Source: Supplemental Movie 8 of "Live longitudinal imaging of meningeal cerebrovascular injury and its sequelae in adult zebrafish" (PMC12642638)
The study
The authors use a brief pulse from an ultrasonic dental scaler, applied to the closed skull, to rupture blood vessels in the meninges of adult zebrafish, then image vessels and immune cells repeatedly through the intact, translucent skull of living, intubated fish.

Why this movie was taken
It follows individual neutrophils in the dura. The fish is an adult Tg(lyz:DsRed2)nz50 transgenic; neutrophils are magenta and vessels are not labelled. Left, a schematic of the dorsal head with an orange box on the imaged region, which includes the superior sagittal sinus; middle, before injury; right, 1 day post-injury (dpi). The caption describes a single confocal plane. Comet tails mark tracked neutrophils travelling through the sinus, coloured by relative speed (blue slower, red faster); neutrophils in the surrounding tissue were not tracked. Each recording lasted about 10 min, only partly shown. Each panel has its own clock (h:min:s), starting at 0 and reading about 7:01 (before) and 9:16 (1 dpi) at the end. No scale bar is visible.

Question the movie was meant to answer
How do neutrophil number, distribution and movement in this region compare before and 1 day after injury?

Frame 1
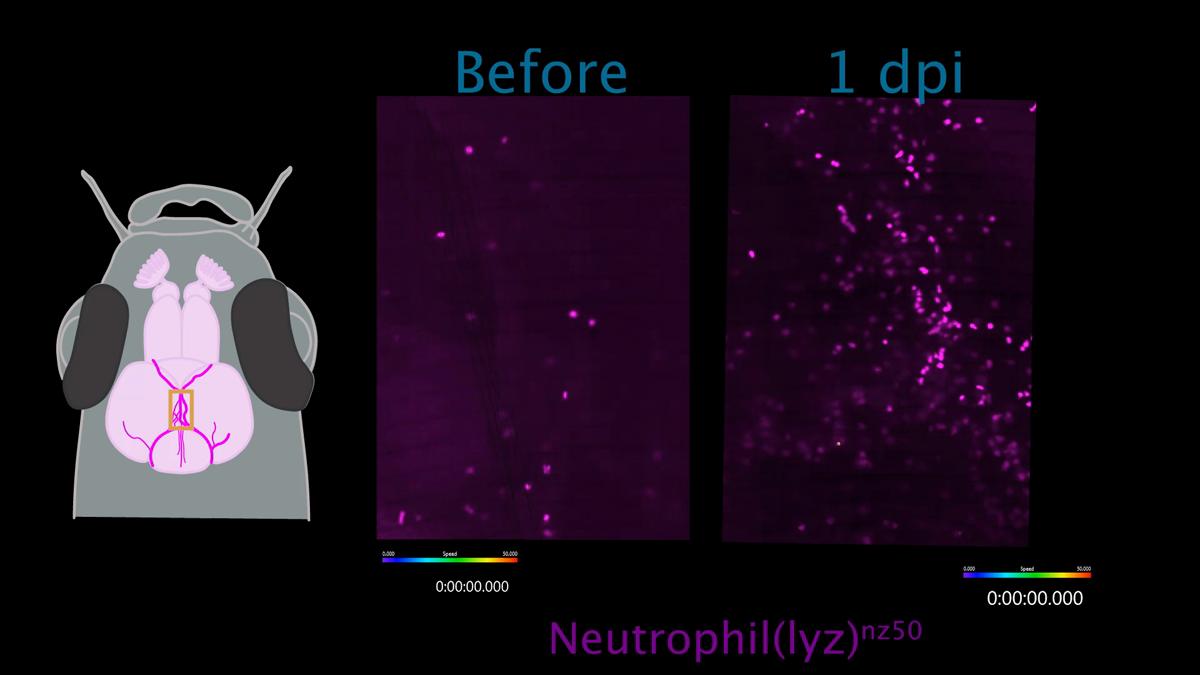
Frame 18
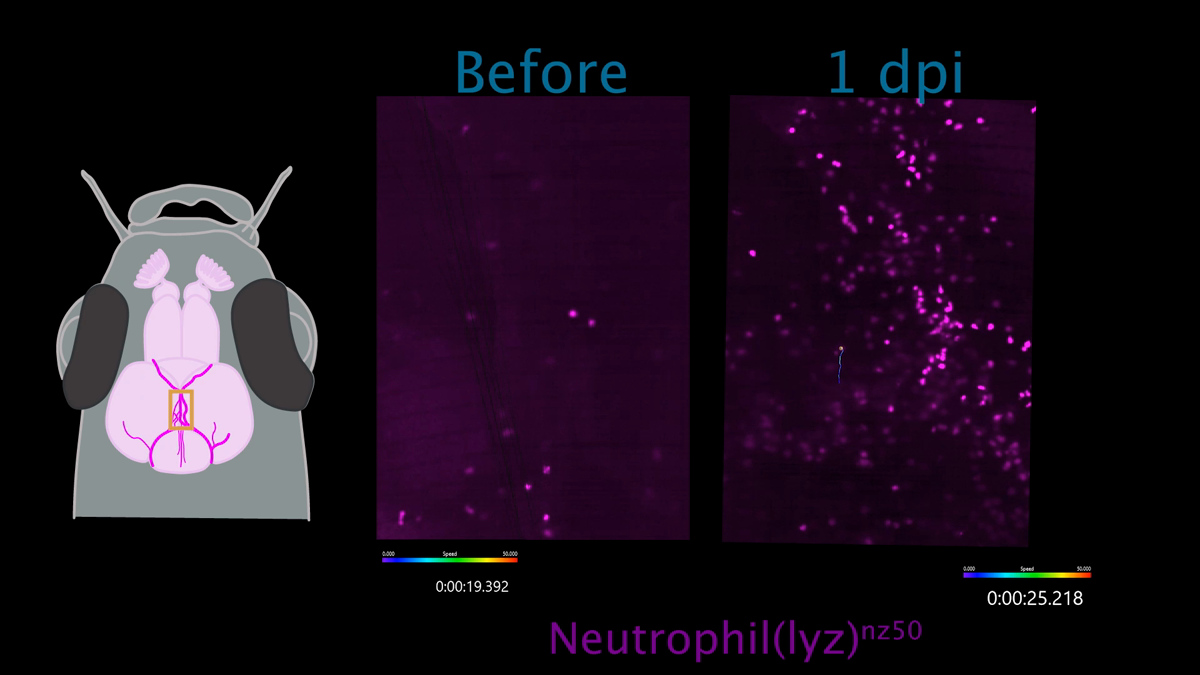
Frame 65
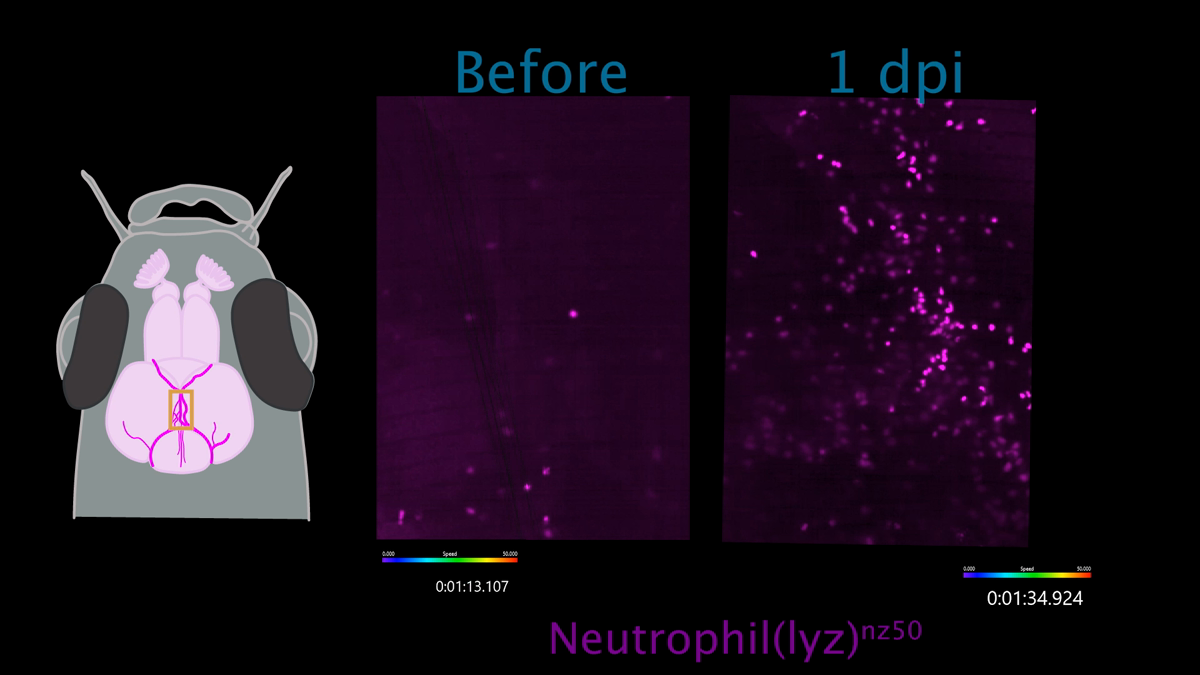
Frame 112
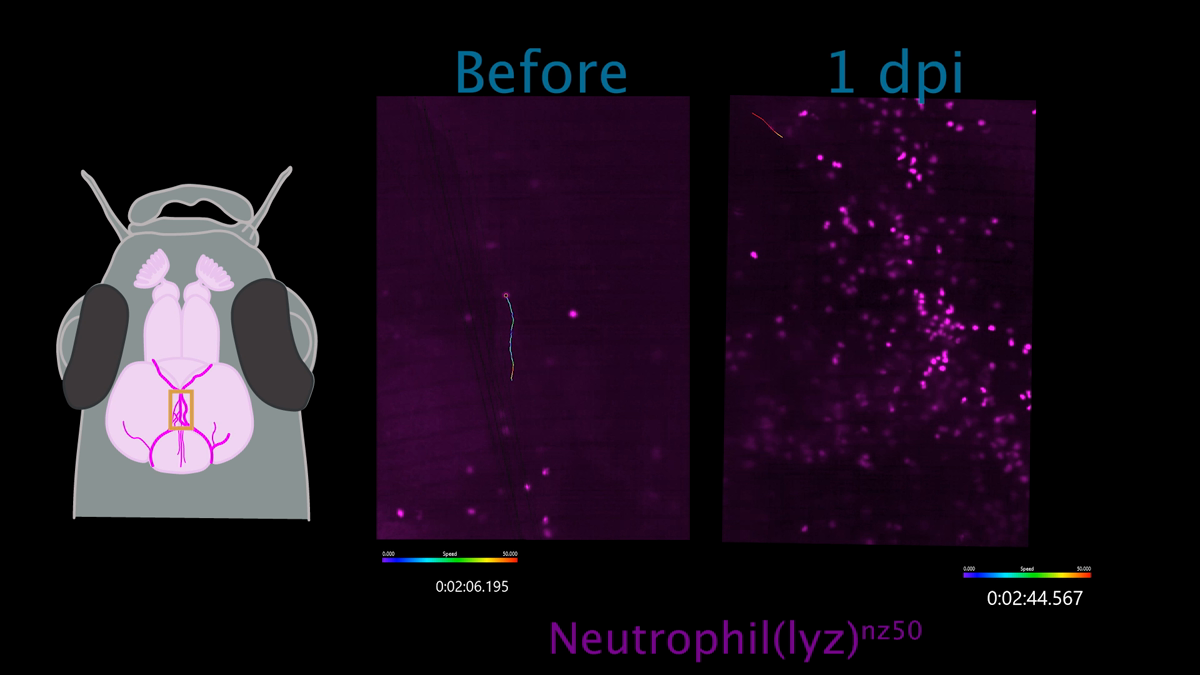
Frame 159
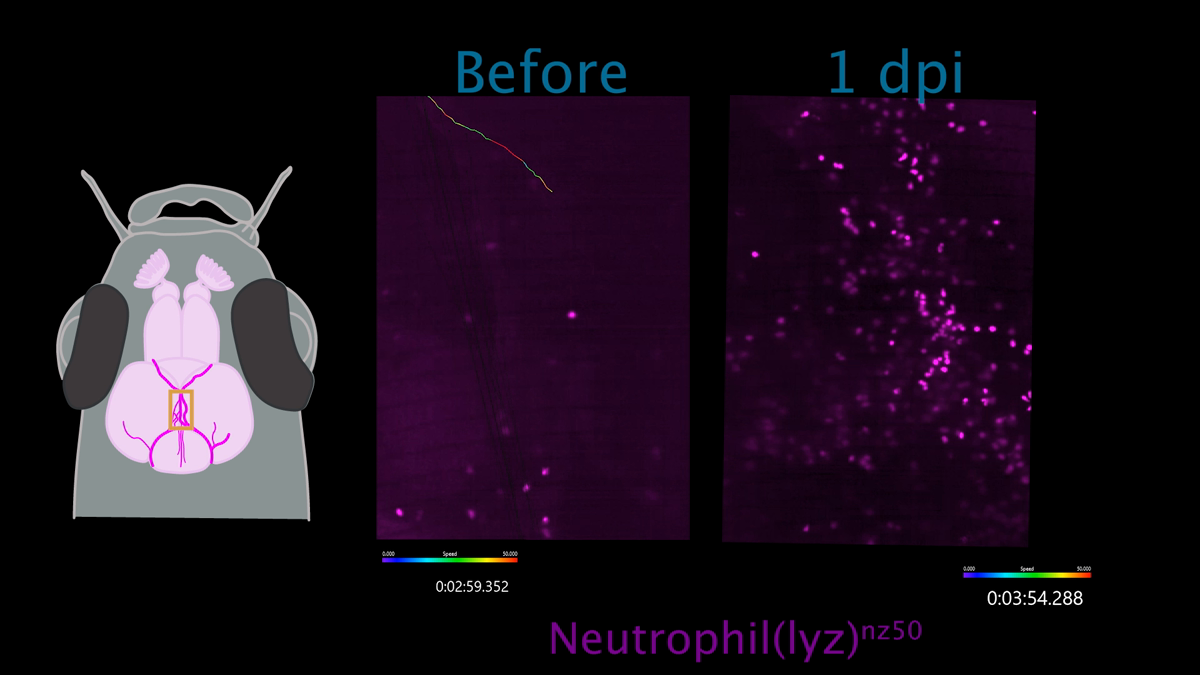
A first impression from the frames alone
The few neutrophils held before injury may mark the site where the dense cluster later sits. Before injury, the lone anchored neutrophil and the neighbour that let go at about 0:36 lie beside one branch. They sit at nearly the same panel-relative position as the dense cluster at 1 dpi, where passing cells repeatedly creep. The other cell held before injury (about 3:59 to 4:55) lies at a similar rostrocaudal level in the parallel branch. The 1 dpi panel is slightly tilted, as if matched to the first view, but registration is not stated. If the match is real, injury may amplify a pre-existing adhesive or slow-flow niche, and baseline holding sites could predict where neutrophils accumulate. The shared panel position is seen. The niche is inference.

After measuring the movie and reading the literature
Resting neutrophils do not clearly predict later swarm
In one zebrafish, two immune cells resting by a brain-covering vein before injury sat within a tenth of a millimetre of where many gathered a day later, but the match is loose, most other resting cells do not fit it, and two days after that the crowd lay mainly elsewhere.

The question is whether the few neutrophils resting beside the sagittal sinus before injury mark where neutrophils crowd a day later. Vessel-labelled registration, more fish and a marked rupture point would be needed, and none is available; this is one fish.

The cells are there. One round neutrophil stays put beside the right branch. A neighbour about 40 µm away rests for about the first half minute, then leaves rostrally, and a third stops in the left branch from frames 212 to 262. They are a selection: eleven reasonably bright stable spots are present.

Moving neutrophils trace the same two-branch loop in both sessions, so the sessions can be registered on vessel path, with residuals of 4 to 8 px, 9 to 15 µm. Two of the three held sites then lie within 100 µm of the cluster centre in every fit, the anchored cell at 55 to 80 µm and the neighbour at 21 to 93 µm; the left-branch site is over 165 µm away. This is the part that holds.

It does not extend. Pooled over all baseline sites, later density is no higher than at random places (p 0.16 to 0.64). Only 1 of 11 stable spots maps within 100 µm of the cluster. The neighbour alone sits in unusually dense tissue, at about the 1% level, but only with the two worst alignments; with similarity or affine fits it does not.

Fig. 6P, the same animal at 3 dpi by the published legend, shows bright cells mainly at lower left, with some still along the right branch. A lasting niche would not predict that; a transient one is not excluded. The injury is aimed just caudal to this field, so lesion-driven accumulation is the simpler account, but it is inferred.

A smaller reading may survive. At 1 dpi lumenal cells creep at 10 to 13 µm/s in mid-level stretches of both branches, against branch medians of 17 and 21, and both lumenal arrests before injury (2 of 2) map nearby. Right-branch cells slow there before injury on two to four passes; left-branch cells do not (n = 3). Another slow stretch has no baseline arrest, and no chance test was run. Endothelial hotspots and curvature-biased adhesion are described already.

Movie 7 gives mixed evidence: early cells lie near the later swarm, but a vessel-like null removes this over the whole field and leaves p = 0.02 and 0.20 mid-field, and it starts after injury. The shared position is partly confirmed; the predictive niche is not supported.

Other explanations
1. An intrinsic slow-flow or arrest stretch of the sinus limb, acting on cells in the lumen without placing the tissue cluster (about 15%). For: 2 of 2 lumenal arrests before injury map near 1 dpi slow stretches; right-branch passes slow there before injury (n = 2-4); some tracks in Fig. 6R,S are slow along the right branch. Against: left branch does not slow at its arrest site before injury (n = 3); slow stretches are broad, a third lies at y 438 with no baseline counterpart, and no chance test along the branch was run; slow colours also appear elsewhere in both branches in Fig. 6R,S.
2. A pre-existing adhesive niche that sets the 1 dpi cluster (about 8%). For: the two nearby cells. Against: pooled null, 1 of 11, cluster mainly elsewhere by 3 dpi. A niche active only at 1 dpi is not excluded.
3. Panel placement alone creates the match (about 5%). Against: the two-branch loop registers to 4-8 px, so anatomy is shared.
The anchored cell may be tissue-resident or overlying, not adherent in the lumen; without a vessel label this cannot be told.

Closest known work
PMC10503216 (opened, passages): preferred neutrophil exit hotspots, tied to ICAM1/ICAM2, with ICAM2 on non-inflamed endothelium. Nearest idea; differs in cultured endothelium and transmigration, with no before/after map of one vessel in a living animal.
PMC6107195 (opened, passages): leukocyte adhesion biased to the inner wall of a curved channel; differs in being in vitro with arterial endothelium.
PMC13107746 (opened, passages): published version of the source, same data; no baseline-site prediction found.
PMC9715433 (not opened, abstract opening only): T and B cell migration hot spots in high endothelial venules.
Left as new: only the untested idea that the same sinus stretches slow or stop neutrophils before and after injury.

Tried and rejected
First detection pass ran out of memory and was redone. Plain overlay was replaced by drift correction and four registrations. The automatic 1 dpi arrest locator picked the wrong object (831,217), so that position was read from kymograph and frames.
Movie 7: cells at 0 h sit where density is later higher than at uniform points (p below 0.001), and 8 of 100 lie within 30 px of the 8 h peak against 1.7 expected. This favours the niche reading on its face. Against a vessel-like null (cells at 1.2 h) the whole-field means are equal, 6.71 vs 6.83 at 8 h and 5.52 vs 5.59 at 11.8 h; mid-field p = 0.02 and 0.20. The null is itself post-injury, and 0 h is after injury, so it is no baseline either way.
Limits: speeds come from my own linker and are relative only; small samples cannot exclude a weak association. A chance test for arrests along the branches was not run.

